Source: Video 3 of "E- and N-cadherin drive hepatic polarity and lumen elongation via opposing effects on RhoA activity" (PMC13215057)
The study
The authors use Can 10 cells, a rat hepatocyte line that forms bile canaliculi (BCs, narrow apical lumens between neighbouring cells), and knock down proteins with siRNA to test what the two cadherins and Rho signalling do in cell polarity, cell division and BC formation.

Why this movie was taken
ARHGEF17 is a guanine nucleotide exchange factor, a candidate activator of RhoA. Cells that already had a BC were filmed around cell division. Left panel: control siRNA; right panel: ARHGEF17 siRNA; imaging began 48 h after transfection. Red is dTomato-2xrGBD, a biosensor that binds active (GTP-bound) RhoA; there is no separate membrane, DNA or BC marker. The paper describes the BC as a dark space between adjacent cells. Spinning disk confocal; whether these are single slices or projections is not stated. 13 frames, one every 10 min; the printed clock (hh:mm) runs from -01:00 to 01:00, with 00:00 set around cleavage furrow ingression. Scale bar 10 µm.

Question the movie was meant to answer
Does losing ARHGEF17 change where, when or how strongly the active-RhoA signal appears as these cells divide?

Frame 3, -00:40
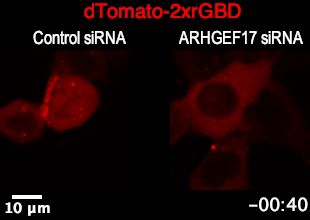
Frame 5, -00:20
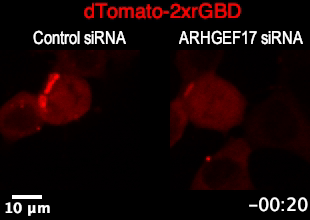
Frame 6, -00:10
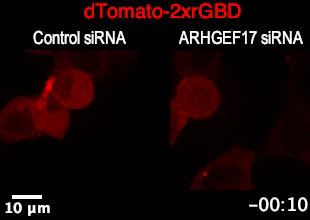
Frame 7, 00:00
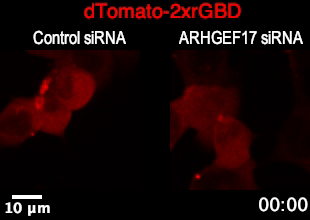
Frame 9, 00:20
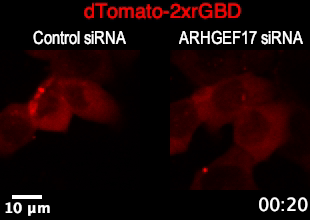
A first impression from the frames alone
The Rho-rich band is parted before the chromosome plate forms, and division later meets that gap. Seen: a narrow dip splits the band at -00:40, when the nuclear barrier has only just gone. One end of the plate at -00:30 points at the dip, and the line between the daughters meets it at -00:10. Known: furrow position is usually set by the anaphase spindle, and hepatocyte division is oriented relative to the canaliculus. Inference: the apical Rho domain may be pre-partitioned, or may act as a landmark that helps set the division plane and lumen partition. A bend or branch in the lumen, or chance in one cell, could give the same picture.

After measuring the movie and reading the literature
Rho-band gap is real, but division misses it
In the one liver cell examined, the band of active RhoA does have a notch before the cell divides, but the predicted and visible division plane meets the band about 3-4 micrometres away, in a bright part, so this cell gives no evidence that the notch marks where division will happen.

Two things must be said first. The test that would settle a landmark, comparing gap and furrow positions over many cells, cannot be run: one cell is measurable. And the cause of the gap cannot be tested without a membrane marker.

Hepatocytes share a narrow lumen, the bile canaliculus, with neighbours, and this control cell has a band of active RhoA along that side. The first reader saw the band parted before the chromosomes align and thought that division later meets the gap.

The gap is real. Signal falls to 0.69 of its flanks at -00:40 and to about 0.6 at -00:30 and -00:20, without clipping. With no search window, a minimum lies at 0.62-0.73 of the band length in 10 of 13 frames. It is present at -01:00 but not at -00:50, so it may precede mitosis, but that is not shown.

The coincidence fails, in 3 of 3 estimates in this one cell. The chromosome plate at -00:30 points 2.8-4.0 µm from the gap, the anaphase mid-plane at -00:20 meets the band 2.8-3.8 µm away, and the line between the daughters at -00:10 meets it 3.8 µm away (overlay). At the last two the band is bright, near 225, against 120-129 in the gap. These are successive views of one spindle, so they are one event. At 00:00 the line was too faint to use. In the authors' Fig. 7C, which shows the same cell, the midbody also lies in the bright upper segment.

Video 1 is less clean than I first wrote. It too has a shallower dip before division, at 0.68 of the band in two successive frames, which disappears by -00:20. Whether the furrow lands there cannot be judged because the lumen reshapes. Its daughter line meets bright band at 00:00 (86th percentile) but average band at 00:10 (57th).

What is the gap? The labelled neighbour lies beside the lower stretch only, in 9 of 9 frames, and its edge is 0.3-2.3 µm from the gap in frames 1-9, though 2.5-3.5 µm in frames 10-13. I infer a corner between contacts. A bend or bulkhead (PMC9930133) is the main rival. A second dip appears higher in the band from 00:20 to 00:40, so the gap is not the only one.

What stands is an uncommented notch in a Rho band. The paper already reports the midbody at the canaliculus and the spindle mostly parallel to it. The landmark idea has no support here, though one cell cannot exclude a looser relation.

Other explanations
1. Bend, branch, bulkhead (membrane fold across the lumen) or focus change at the dip: about 30%. FOR: slope and width change at the dip; Video 1 has dips too; bulkheads exist in hepatocytes (PMC9930133). AGAINST: Fig. 7C shows the two-part band in SUM images, so pure focus loss is less likely; the movie's own projection type is not stated. 
2. Dip as landmark or pre-partition for division: about 5%. FOR: it deepens before the plate forms; a dip is also present before division in Video 1. AGAINST: 3 of 3 plane estimates miss by 2.8-4.0 µm in the one testable cell. A loose or indirect relation cannot be excluded from one cell. 
3. Noise or compression: under 5%. AGAINST: 30-40% deep and at a similar position in 10 of 13 frames; it is weak in the first two frames, so noise is less easily excluded there.

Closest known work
Nearest: PMC13215057 (source, opened): same cell, midbody at the bright canalicular Rho zone, spindle mostly parallel to the canaliculus; no gap discussed. What is left as new is only an uncommented dip in one cell, with a weaker one in another. PMC3866089 (opened): spindle poles aim at an LGN-rich apicolateral landmark in hepatocytes; a landmark for poles, not a Rho gap for the furrow. PMC9930133 (opened): bulkheads crossing the canaliculus, a structural candidate; no link to division in passages read. PMC6381790 (opened): tricellular junctions predict division orientation, not furrow contact with a junction. PMC5715026 (abstract only): cytokinesis as a landmark for the lumen.

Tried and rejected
My first report said Video 1 lacks a stable dip and that its daughter line meets the brightest part of the band. Re-testing corrected both: Video 1 has a dip at 0.68 in two successive frames, and the fitted line meets the band at the 86th percentile of intensity at 00:00 (bootstrap 134-178, maximum 178) but only the 57th at 00:10 (120-128, maximum 169). First dip tracking used a 0.50-0.82 window, which builds in persistence; repeated without it. Daughter line at 00:00 in the main movie: too faint. Neighbour edge at 6 px: spoiled in 5 of 13 frames. Saturation as the cause: rejected. Needed but impossible here: membrane, junction and DNA markers, z-stacks, many cells with comparison to random positions.

